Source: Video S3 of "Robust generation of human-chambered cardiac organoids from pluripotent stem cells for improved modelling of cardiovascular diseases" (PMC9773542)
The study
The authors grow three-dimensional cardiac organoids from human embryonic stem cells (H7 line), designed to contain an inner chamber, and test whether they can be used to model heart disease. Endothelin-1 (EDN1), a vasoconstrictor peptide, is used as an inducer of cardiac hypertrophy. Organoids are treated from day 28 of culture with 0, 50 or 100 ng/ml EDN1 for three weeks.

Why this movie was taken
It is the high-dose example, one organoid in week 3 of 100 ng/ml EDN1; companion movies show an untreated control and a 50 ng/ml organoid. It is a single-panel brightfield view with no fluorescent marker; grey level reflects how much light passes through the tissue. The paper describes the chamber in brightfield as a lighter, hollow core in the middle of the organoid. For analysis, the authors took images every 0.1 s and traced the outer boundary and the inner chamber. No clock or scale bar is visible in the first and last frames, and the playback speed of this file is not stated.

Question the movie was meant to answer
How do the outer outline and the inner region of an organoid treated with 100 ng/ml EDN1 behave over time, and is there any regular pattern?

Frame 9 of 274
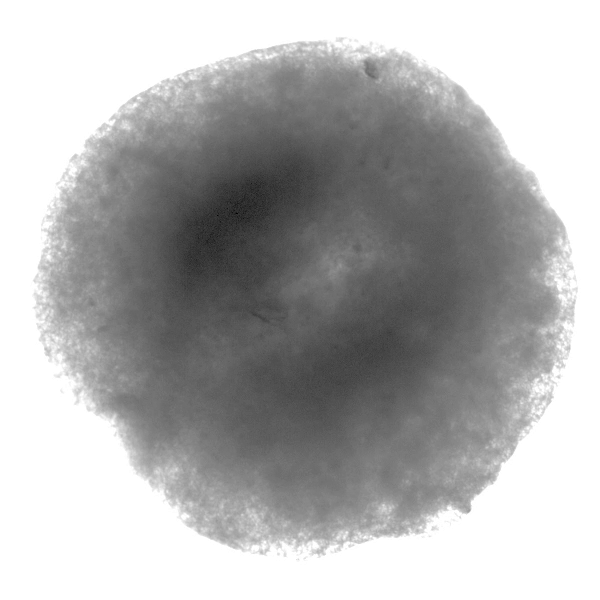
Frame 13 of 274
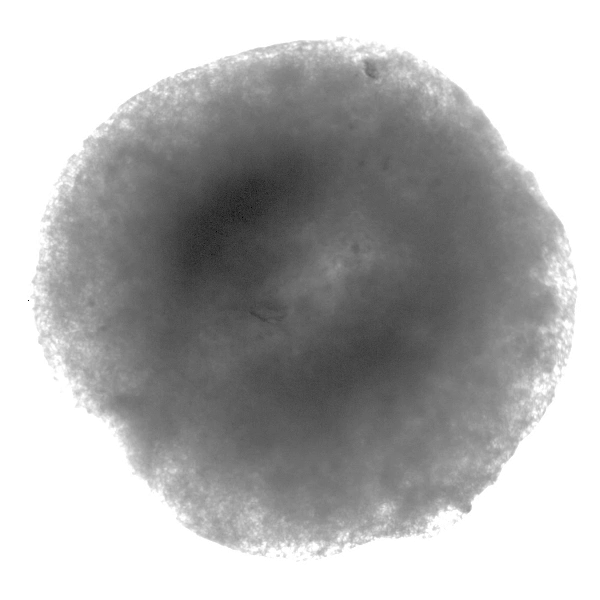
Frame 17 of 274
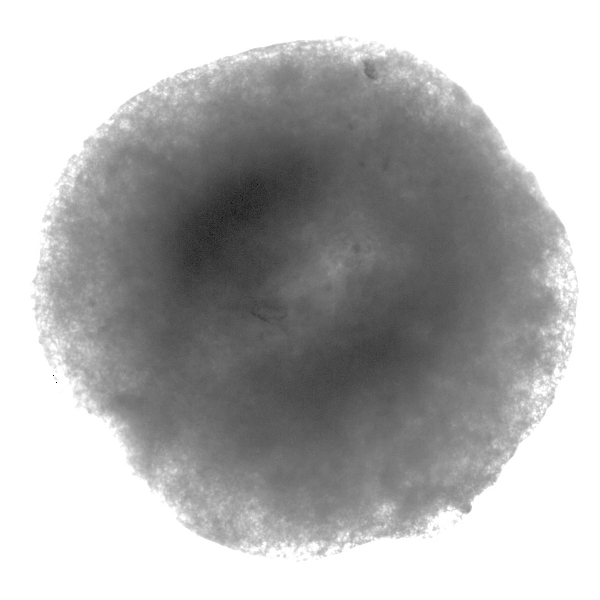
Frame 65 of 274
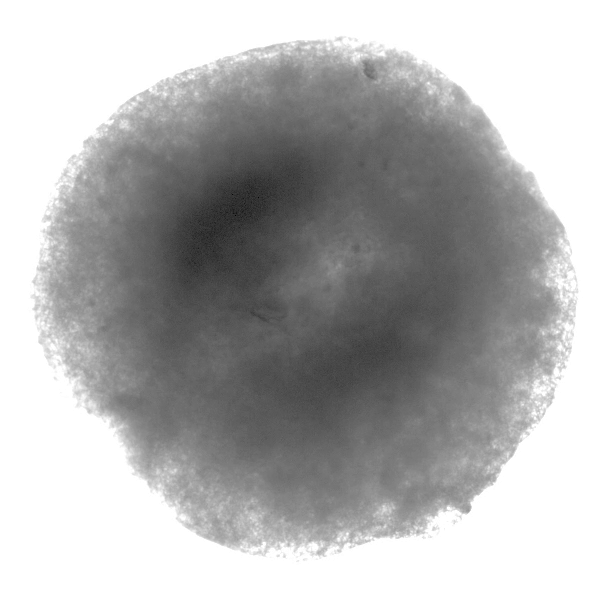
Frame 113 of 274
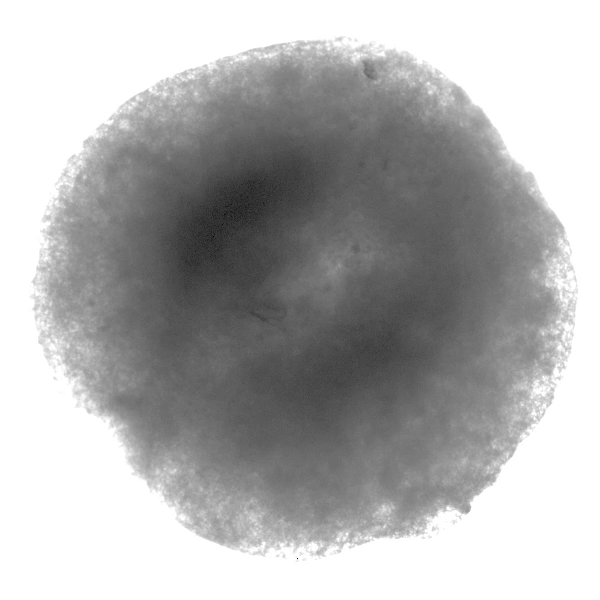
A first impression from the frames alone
Relaxation is out of step across the organoid: one flank recoils first and slightly overshoots. The notes record that the flank beside the densest band returns early and lies slightly outside its resting position while the opposite rim is still drawn in. The post-beat frames 13 and 141 fit this, with both margins displaced slightly to the same side. Two explanations compete. Regions may clear calcium or detach cross-bridges at different speeds, so the still-active side stretches the relaxed side. Alternatively, the whole organoid may translate or rock as it relaxes. A repeated sequence would be an organoid version of regional relaxation dyssynchrony, which area traces would hide.

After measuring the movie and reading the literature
Heart organoid relaxes unevenly, bulging on one side
In all 17 beats of one endothelin-treated mini-heart, one flank moved outward past its resting position late in the beat while the opposite side was still pulled in, and sliding of the whole mini-heart explains only part of this.

A healthy heart contracts and lets go as one. This organoid starts roughly together but does not let go together. What causes that was not tested: there is no calcium signal, second view or dish rotation for this organoid.

I tracked the tissue's own texture in 528 tiles through all 274 frames, aligned 17 beats and checked the tracker with known shifts. About 4.3 frames after onset, the upper-left rim outside the densest band lies 0.53-0.89 px beyond rest while the right rim is 0.68-1.27 px inward, in 17 of 17 beats. After translation and rotation are removed, both signs remain in 17 of 17, smaller. An outline trace agrees in 17 of 17 at the upper left.

Sliding matters. About two thirds of the upper-left overshoot, and all of it in the neighbouring left sector, is a whole-body shift. Yet rigid motion explains only 32% of displacement variance at that phase.

Local area strain is independent of sliding. In 17 of 17 beats the upper-left patch is expanded while the upper-right sector is still shortened. On average, four shortening patches start within 0.3 frame but half-relax between 3.2 and 5.1 frames. The flank does not relax early after its own contraction, as first proposed: it barely shortens and expands. 'Weak flank displaced by longer-contracting tissue' is inference, and tilt out of the plane is not excluded; bottom sharpness falls up to 11%.

Several results go against a wider claim. One time course still explains 89% of strain variance. Expanding interior sites are nearly as common in the control (15%) as here (19%). Half-rise spread equals the control's. Relaxation spread is 0.78 frame here but 0.47 at 50 ng/ml against 0.43 in control. The rim overshoot itself occurs in the 50 ng/ml organoid and not in the control, 1 of 2 companion brightfield movies. With one organoid per dose I claim no EDN1 effect. Calcium width is somewhat more variable across the one beating 100 ng/ml organoid (about 16%) than in the others (6-9%), a weak hint in different organoids.

The source paper (text, Figs 5, 6, S6) reports area, wall thickness, rate, fractional shortening and whole-organoid calcium, not regional timing. Uneven timing is known in engineered bundles (PMC10965069), and stretch between unequal segments in patients. What is left as new is the same kind of motion in one chambered organoid. Simultaneous calcium and strain, faster imaging, rotation and many organoids would decide.

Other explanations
(1) Whole-body translation or rocking in plane: real, supplies about two thirds of the raw upper-left overshoot and all of it in the adjacent left sector, but signs survive its removal in 17 of 17 beats and it explains only 32% of variance at phase 4-5. Sole cause: about 8%.
(2) Out-of-plane tilt or parallax imitating strain: not excluded. Sharpness changes up to about 4% at upper left and upper right but up to 11% at the bottom; brightness changes up to 2 grey levels. Main cause: about 17%.
(3) Slow conduction to the right side: the right rim bulges out first and peaks late, as a late-activated wall would; half-rise spread (sd 0.30 frame) is not larger than in the control (0.27) and upper-right strain starts within about 0.3 frame of the other patches. Coarse sampling limits this. Main cause: about 10%.
(4) Regional differences in calcium removal: untested here. In other organoids, 5th-95th percentile transient width is 10.2-11.9 frames (about 16% of median) in the one beating 100 ng/ml organoid, against about 9% in the one usable control object and about 6% in two at 50 ng/ml. That is a weak hint for this rival, not evidence: different organoids, surface signal, blocks near the edge.
(5) Tracking noise, drift or repeated frames: under 2%.
Probabilities overlap.

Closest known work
NEAREST: PMC10965069 (MicroBundleCompute, opened): brightfield optical-flow strain in hiPSC cardiac microbundles; peak contraction does not occur in the same frame in all subdomains. Same: method and uneven timing. Left as new: a free, chambered organoid; a flank going past rest while the opposite rim is inward; rigid motion separated.
PMC13492994 (opened): synchrony and asynchrony metrics, 670 tethered microbundles.
PMC8393947 (review, opened): post-systolic shortening and early systolic lengthening from imbalance between neighbouring segments, including hypertrophic hearts; same kind of motion, in patients.
PMC10716988 (opened): early shortening then rebound stretch of an earlier-activated wall; same shape as the upper-left rim trace, but whole ventricle and activation delay.
PMC9409501 (abstract only): post-systolic shortening in hypertrophied ventricles.
PMC9054831 (heart organoids, opened): no regional motion found with the words searched.

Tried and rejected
Whole-body shift as full explanation. Onset delay as main cause, with the limit that half-rise spread equals the control's. A dose effect: dropped, because 50 ng/ml relaxation spread (0.47) is close to control (0.43). Expansion as an EDN1 sign: dropped (15%, 41%, 19% of interior sites in control, 50, 100). Calcium: one control object was two touching organoids and one 100 ng/ml object only flickered weakly; both set aside. First onset finder missed a beat and blurred the average; redone in a check. A check crashed; repeated as a check. Positive strain at the control's outermost tiles may be an edge effect.

